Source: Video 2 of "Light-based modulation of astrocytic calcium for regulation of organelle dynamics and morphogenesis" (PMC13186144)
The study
The authors expose primary rat cortical astrocytes in culture to light from a microscope's mercury lamp at different powers and durations, record calcium by live imaging, and study how calcium relates to organelle movement and process growth.

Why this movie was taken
It is part of the basic description of the stronger of two lamp protocols, 10 s at 44-46 mW through a GFP filter, which the authors call "Global". The astrocyte expresses the calcium sensor GCaMP6f (brighter when calcium rises). Top row: resting; bottom row: "Global" protocol. Left, in grey: a projection of the calcium signal over about 4 min, a summary image rather than a time-lapse. Right, in green: the time-lapse, with a white outline whose meaning is not explained. Frames are 0.5 s apart; the printed clock runs from 0 to 249 s. The exact moment of lamp exposure relative to this clock is not stated. Playback 30 frames/s. Scale bar 10 µm.

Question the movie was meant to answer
Does the calcium signal differ between the resting and illuminated recordings, and if so where in the cell, when, and for how long?

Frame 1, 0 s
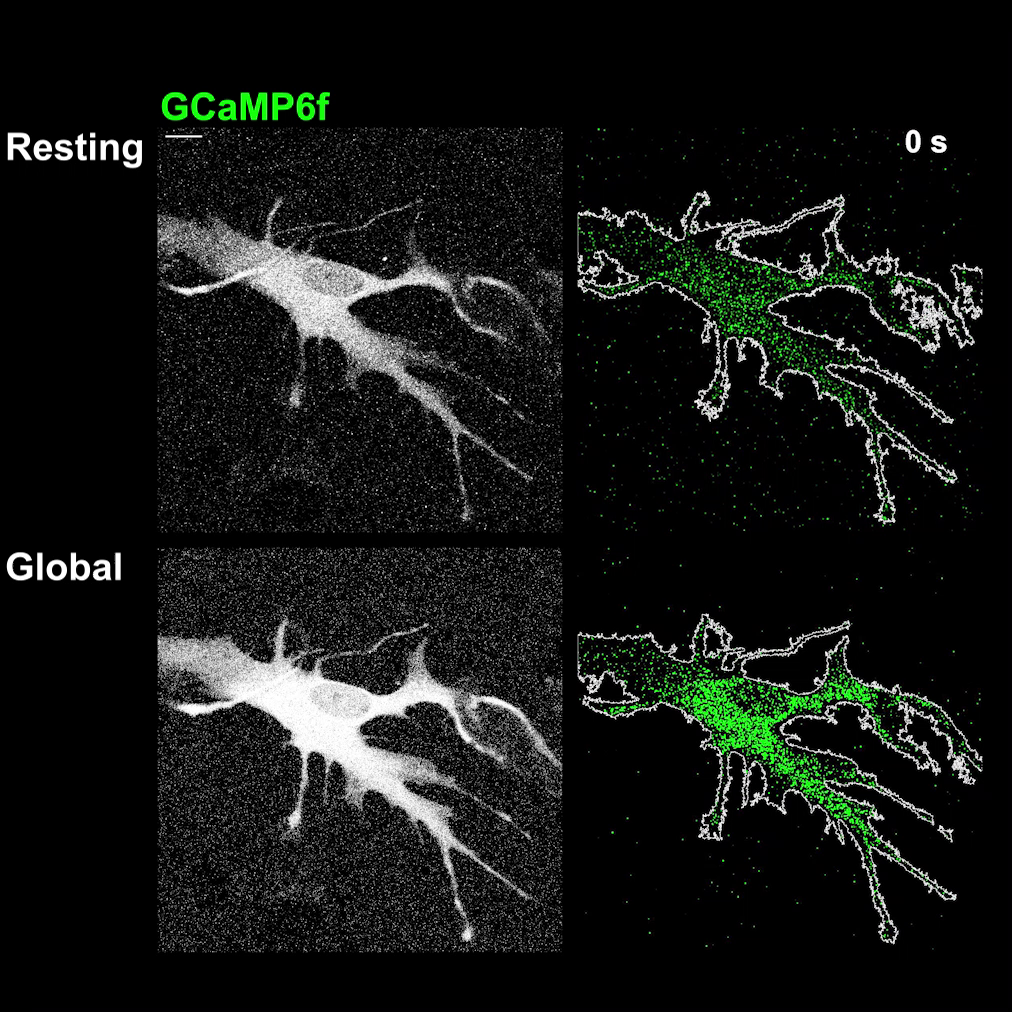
The two rows appear to show the same astrocyte, with matching soma, nucleus and branches, recorded at rest and under the lamp protocol. Its broad cell body gives off tapering processes, some ending in small swollen tips. Astrocytes do not fire action potentials. They signal largely through cytosolic calcium, kept near 100 nM by pumps and raised by release from the endoplasmic reticulum, typically through IP3 receptors, or by entry across the plasma membrane. Such rises may stay within one process or spread through the cell, and in other cells calcium can halt mitochondria by acting on their motor adaptors. The experiment asks whether strong light pushes this system into a cell-wide rise.

At clock 0, GCaMP6f signal at rest is sparse, strongest in the soma and fading into the processes, consistent with low calcium. In the Global recording it is already about two to three times denser in the soma and proximal branches, while distal branches stay weak. Calcium is therefore probably already raised, perhaps because exposure came before the clock started. The dark area outside the cell is no brighter than at rest, which argues against display scaling as the whole cause, although a shifted baseline could contribute. The soma-to-tip gradient partly reflects cell thickness and sensor amount, and the dimmer nucleus fits a sensor largely excluded from it. The brighter Global projection covers minutes, so it cannot date the rise.

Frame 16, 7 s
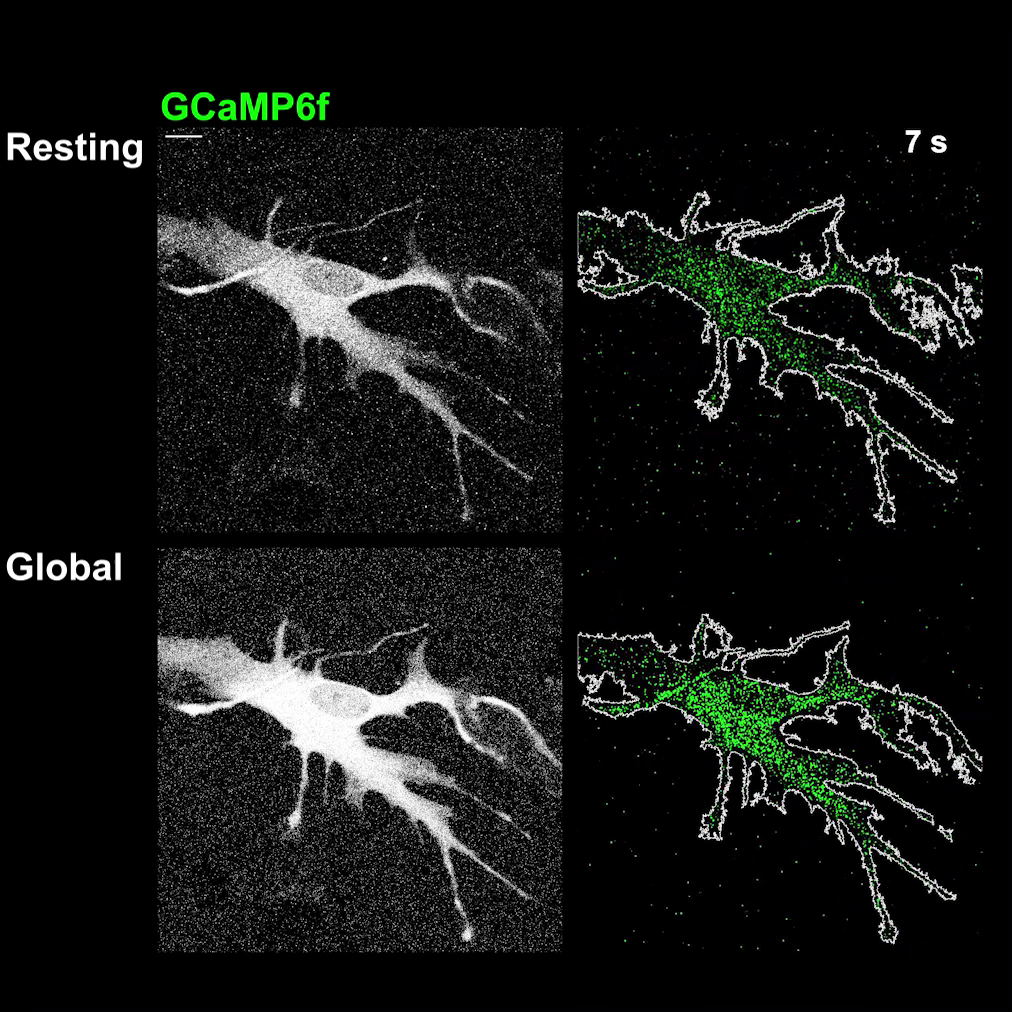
The illuminated astrocyte sends a calcium rise inward along its thick lower arm, then starts to bring calcium down. GCaMP6f in the arm nearly doubles between 2 and 4 s, peaking in its outer part at about 3.5 s, in the lower soma at 5 s and in the central soma near 6 s. That is roughly 40 µm in 2 s, about 20 µm/s, and fits IP3-receptor release in which calcium sensitises neighbouring receptors, though staggered separate releases could look similar. By 7 s the arm has fallen back and the left soma, about 2.5 times rest at 0 s, has lost a fifth of its signal, so pumps are probably already clearing calcium.

A second event runs in the slender process beside the broad left arm, which peaks at about 3 s. By 7 s its outer part has faded, while a thin streak persists where it meets or crosses the soma, so this rise too seems to move inward. A thin process has little volume, so a small influx can raise its calcium sharply. The thread may overlie the soma, even as part of another cell, so entry into the soma is unproven.

The resting recording shows no comparable event so far.

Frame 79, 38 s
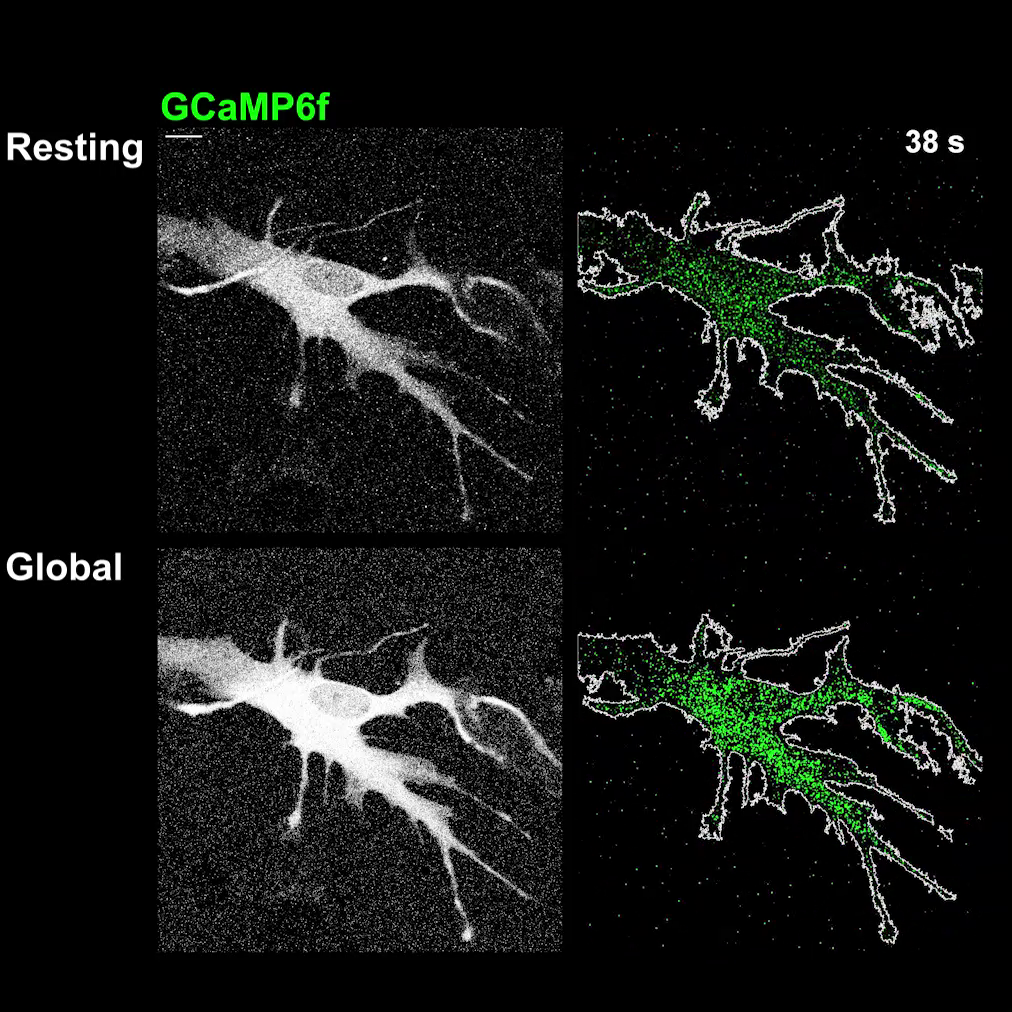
The illuminated astrocyte lets its soma recover partway, then produces brief calcium rises at separate sites rather than one wave. Soma GCaMP6f falls until about 11 s, to roughly 1.6 times rest. One curved branch of the arm beyond the nucleus fires near 12 s and its branch point at 13 s, then the lower arm at 14 s, the swollen tip of a short process near 18 s, and the slender left process at 21 s and again at 27 s. By 37 to 38 s both curved branches light up while the soma rises moderately.

Scattered sites and quiet gaps suggest semi-independent compartments, each with its own release or entry. The left process fires at 3, 21 and 27 s, so it can recover within about 6 s, perhaps before its stores are fully refilled, though neither stores nor receptors are measured here.

At rest, the same left process lights along its whole length at about 11 s, as brightly as in the illuminated recording, and the soma does not follow. The tip of the long lower process also brightens modestly near 26 s. These sites are therefore probably intrinsically excitable. Light has not made the left process's rises stronger so far, but they come more often, over a raised soma.

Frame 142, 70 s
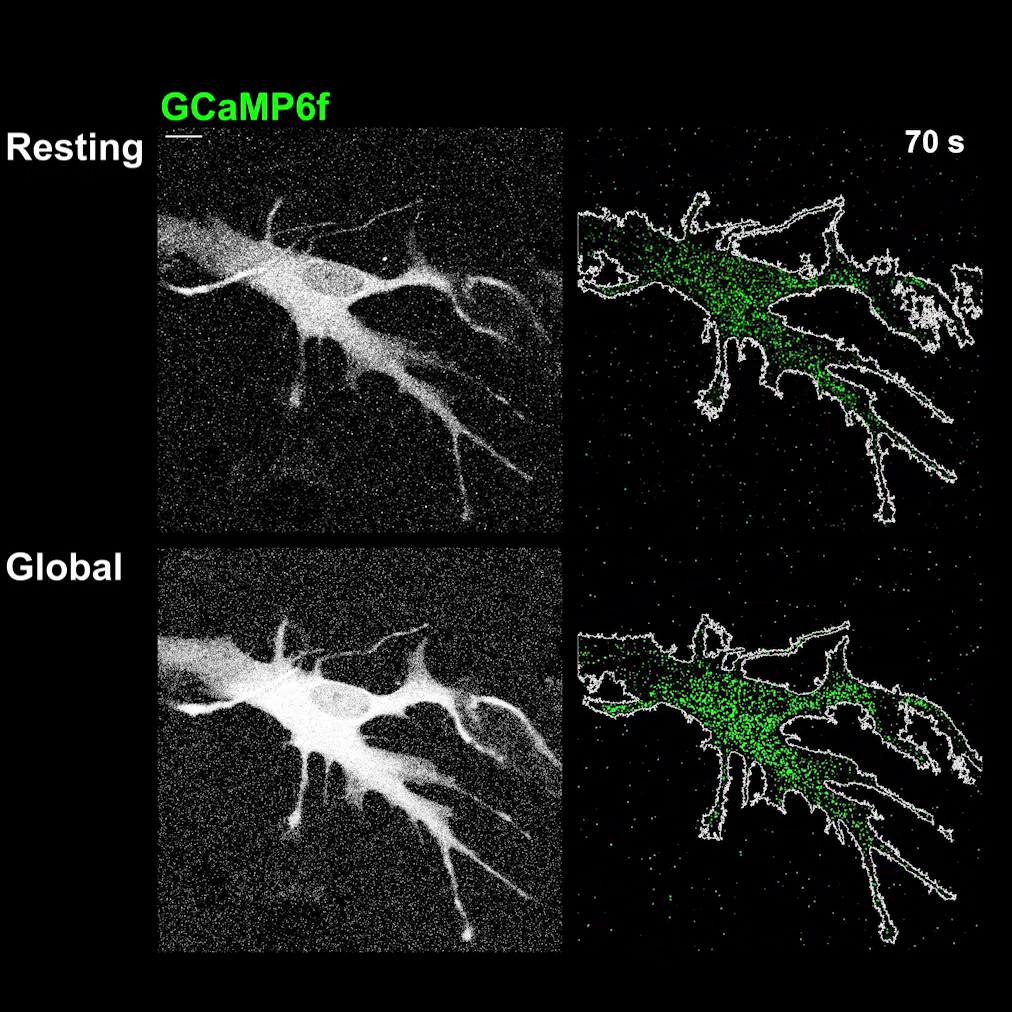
The illuminated astrocyte now recruits its whole soma, with rises that travel both into and out of the lower arm. GCaMP6f brightens around the fork of the long lower arm at about 43.5 s, then along the arm, and reaches the lower and central soma by 46 to 46.5 s, where the signal climbs by nearly half in 2 s. The next rise runs the other way: it peaks in the left and central soma at 55 s, in the lower arm at 57 s and at the fork by 58 s, about 60 µm at roughly 16 µm/s. A smaller soma rise follows near 62 s. Fronts in opposite directions fit IP3-receptor clusters triggering their neighbours from whichever end fires first.

Other sites fire alongside: a curved branch near 53 s, the slender left process near 59 s and the branch point beyond the nucleus near 65 s. Between rises the signal drops, and by 70 s the soma is as low as at any point so far, about 1.5 times rest, so pumps still clear calcium and this is not one lasting leak from light damage.

The resting astrocyte is not silent. The end of its lower arm brightens at about 41 s, and its fork lights clearly at 63 s and the rise spreads a short way inward, without recruiting the soma.

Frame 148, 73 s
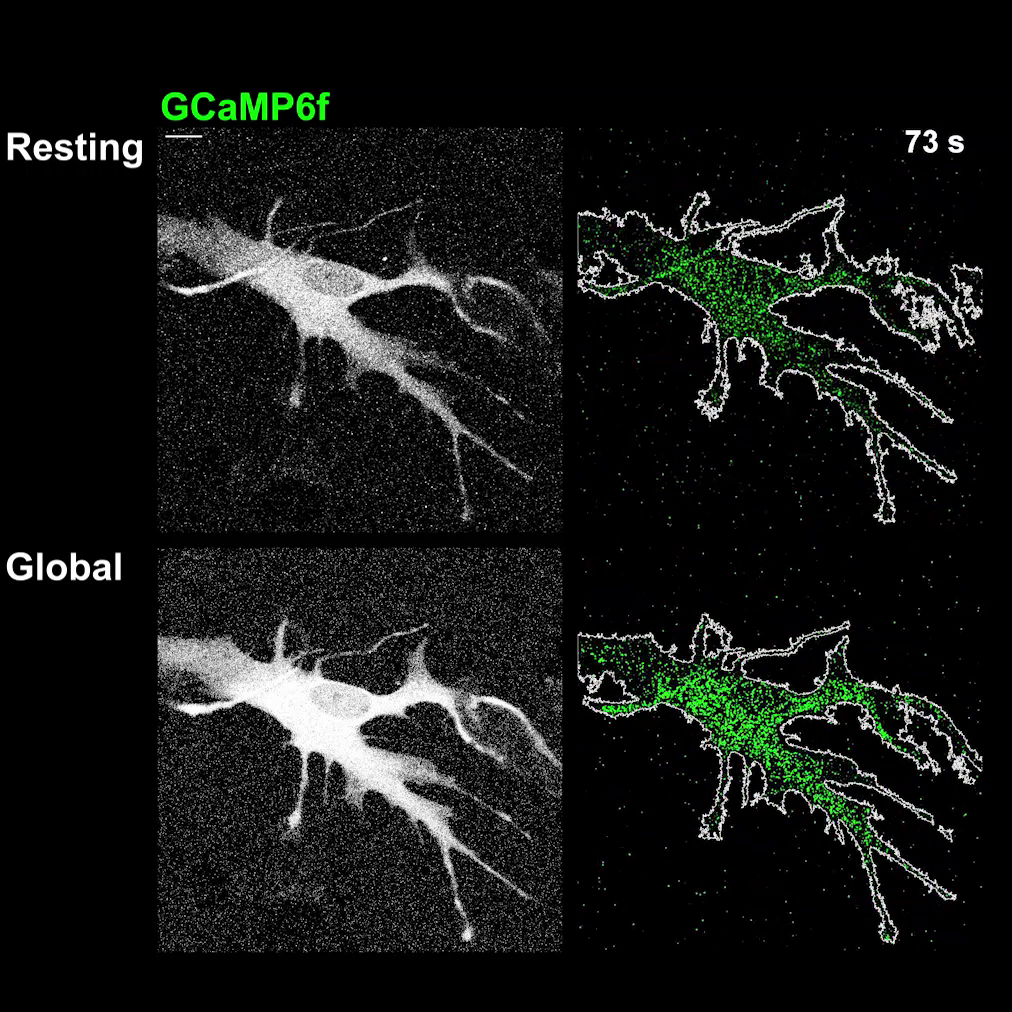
The illuminated astrocyte raises calcium again from its lowest soma level so far, at first on the left side. GCaMP6f becomes denser by about 71.5 s in the soma near the base of the slender left process, then by 72 to 73 s through the central and lower soma. By 73 s the arm beyond the nucleus is brighter and a streak lights one of its curved branches, while many thin tips stay dim. The soma gains about a quarter in 2 s, a slower rise than those at about 46 and 54 s.

This order suggests spread from the left side of the soma, probably by calcium-induced opening of IP3 receptors, since diffusion alone is slow over such distances in buffered cytosol. Yet the outer lower arm brightens just as early, and the curved branch already shows spots near 72 s, so separate local releases are possible there.

At rest, a faint streak appears by 72 to 73 s along the same thread crossing the soma, without a comparable soma-wide rise. The thread is therefore active without the lamp; light may make the soma more responsive.

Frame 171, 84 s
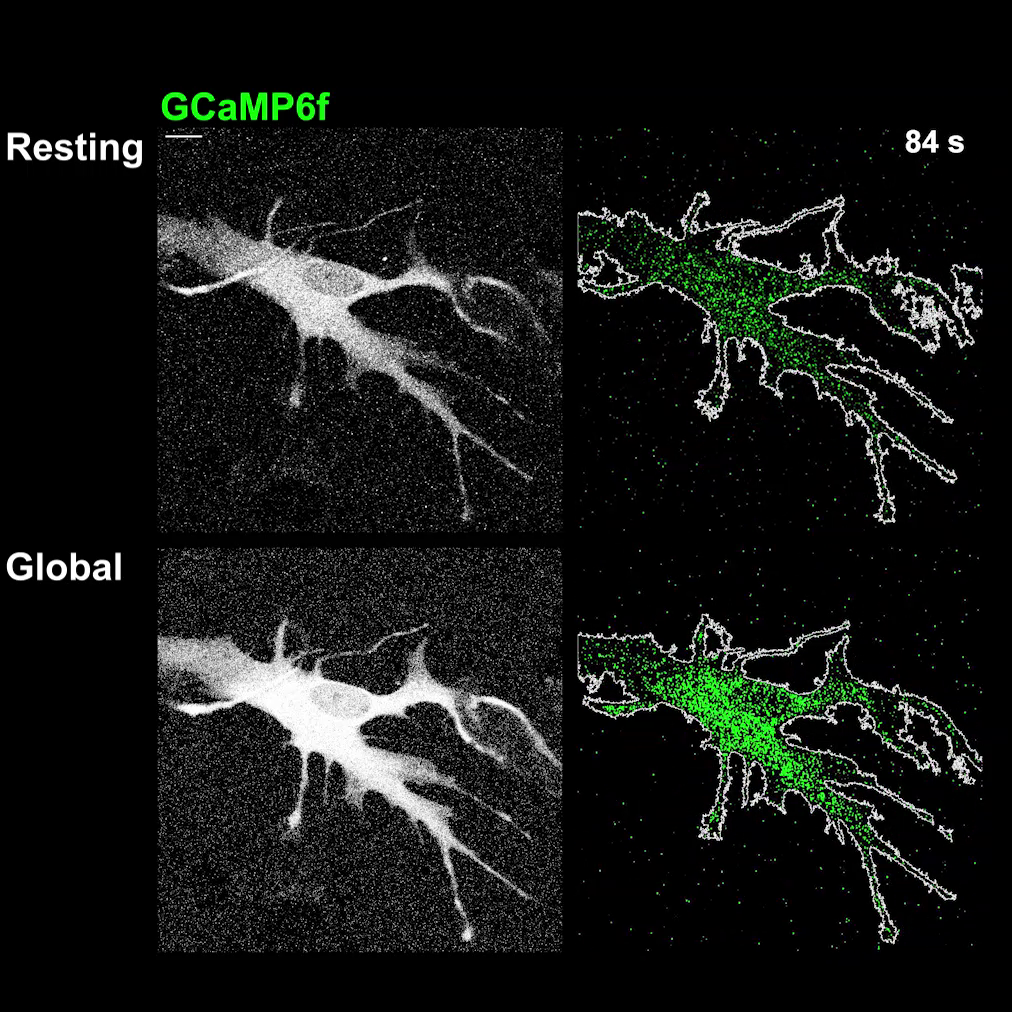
The illuminated astrocyte keeps its soma calcium high by repeated rises while its thinner branches recover. Soma GCaMP6f peaks at about 75 s, when the lower soma and thick lower arm join, and again at 78 s, strongest on the left. It dips by about a sixth over 80 to 82 s and climbs again by 84 s. Meanwhile the streak in the curved branch peaks at about 73.5 s and has largely faded by 76 s, and the arm beyond the nucleus is sparser by 84 s.

Purified GCaMP6f lets go of calcium in well under a second (PMC5138832), so these separate peaks probably reflect calcium itself: repeated IP3-receptor release, perhaps supported by store-operated entry through the plasma membrane, with pumps only partly catching up in between. Thin branches have more membrane per volume, so their pumps can clear calcium sooner, although their release may simply have been briefer. Light damage that leaks calcium could also hold the soma up, but it would not easily explain the rises and dips.

At rest, the thread's streak fades within a few seconds and the soma stays low, so only the illuminated soma shows this prolonged elevation.

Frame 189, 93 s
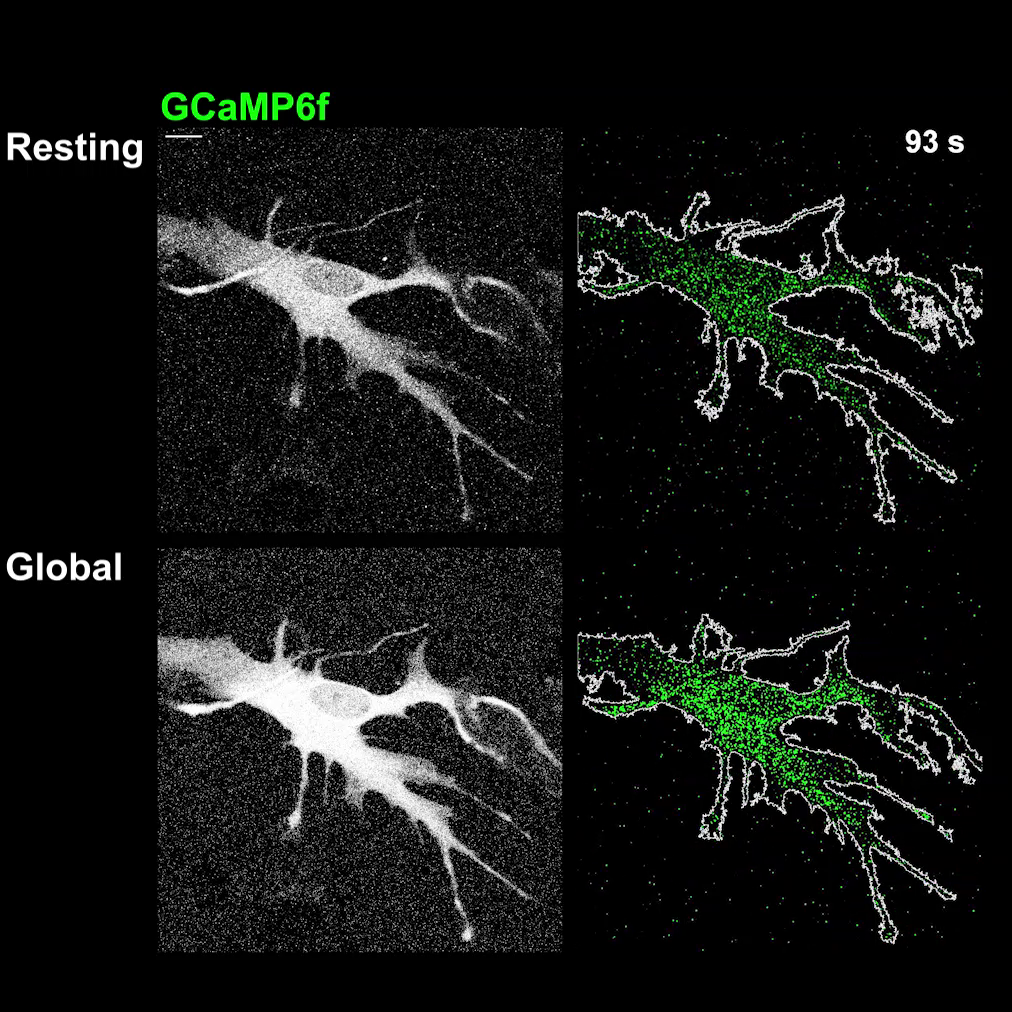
The illuminated astrocyte drives its soma calcium to the highest level so far, then clears about a third of the signal within a few seconds. GCaMP6f climbs from 84 s to a peak near 86 s, almost three times rest, and falls sharply by 89 to 90 s. A partial rebound near 90.5 s is gone by 92 to 93 s, when the soma is sparser but still about twice the resting level. Release therefore probably stops abruptly as IP3 receptors close, while pumps return calcium to the endoplasmic reticulum and out of the cell, and the new small release shows that the cycle can restart before recovery is complete.

As the soma falls, the branch point beyond the nucleus brightens modestly from about 90 s, which argues against bleaching or focus drift dimming the whole cell. This site has fired several times at irregular intervals, so it follows no fixed rhythm. A spot in one thin lower process near 93 s is about three times brighter than before, probably a small local event.

The resting recording shows no clear change.

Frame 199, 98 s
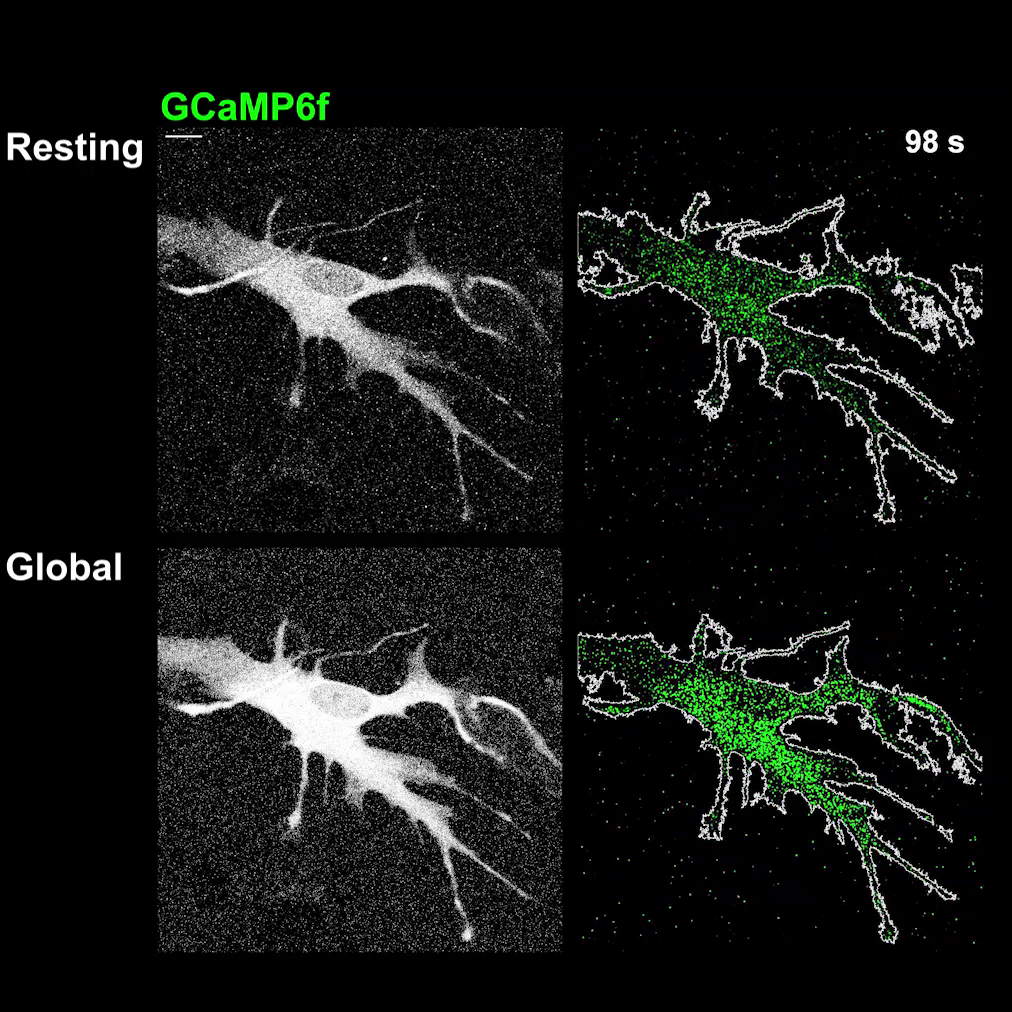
The illuminated astrocyte raises calcium in its soma again, this time with the arms ahead of the cell body. The arm beyond the nucleus leads: GCaMP6f brightens at its branch point by 93 s and along it by 94 to 95 s, then partly fades. The thick lower arm rises over 95 to 98 s. By 98 s the signal is densest in the lower soma.

This order suggests inward spread. The lower arm is the likelier immediate source, because its peak runs straight into the lower soma, whereas the arm beyond the nucleus peaks about 3 to 4 s earlier and has already dimmed. It may still have primed the soma, and separate overlapping releases remain possible. The rise at 71 s began on the left, so different sites can probably recruit the soma. The intervening fall also argues against a steady leak.

A curved distal branch lights up as a streak at 98 s, after its parent arm has peaked, as a local release or delayed outward spread. The slender left process dims, and the spot in the thin lower process has gone. The resting recording shows no comparable rise.

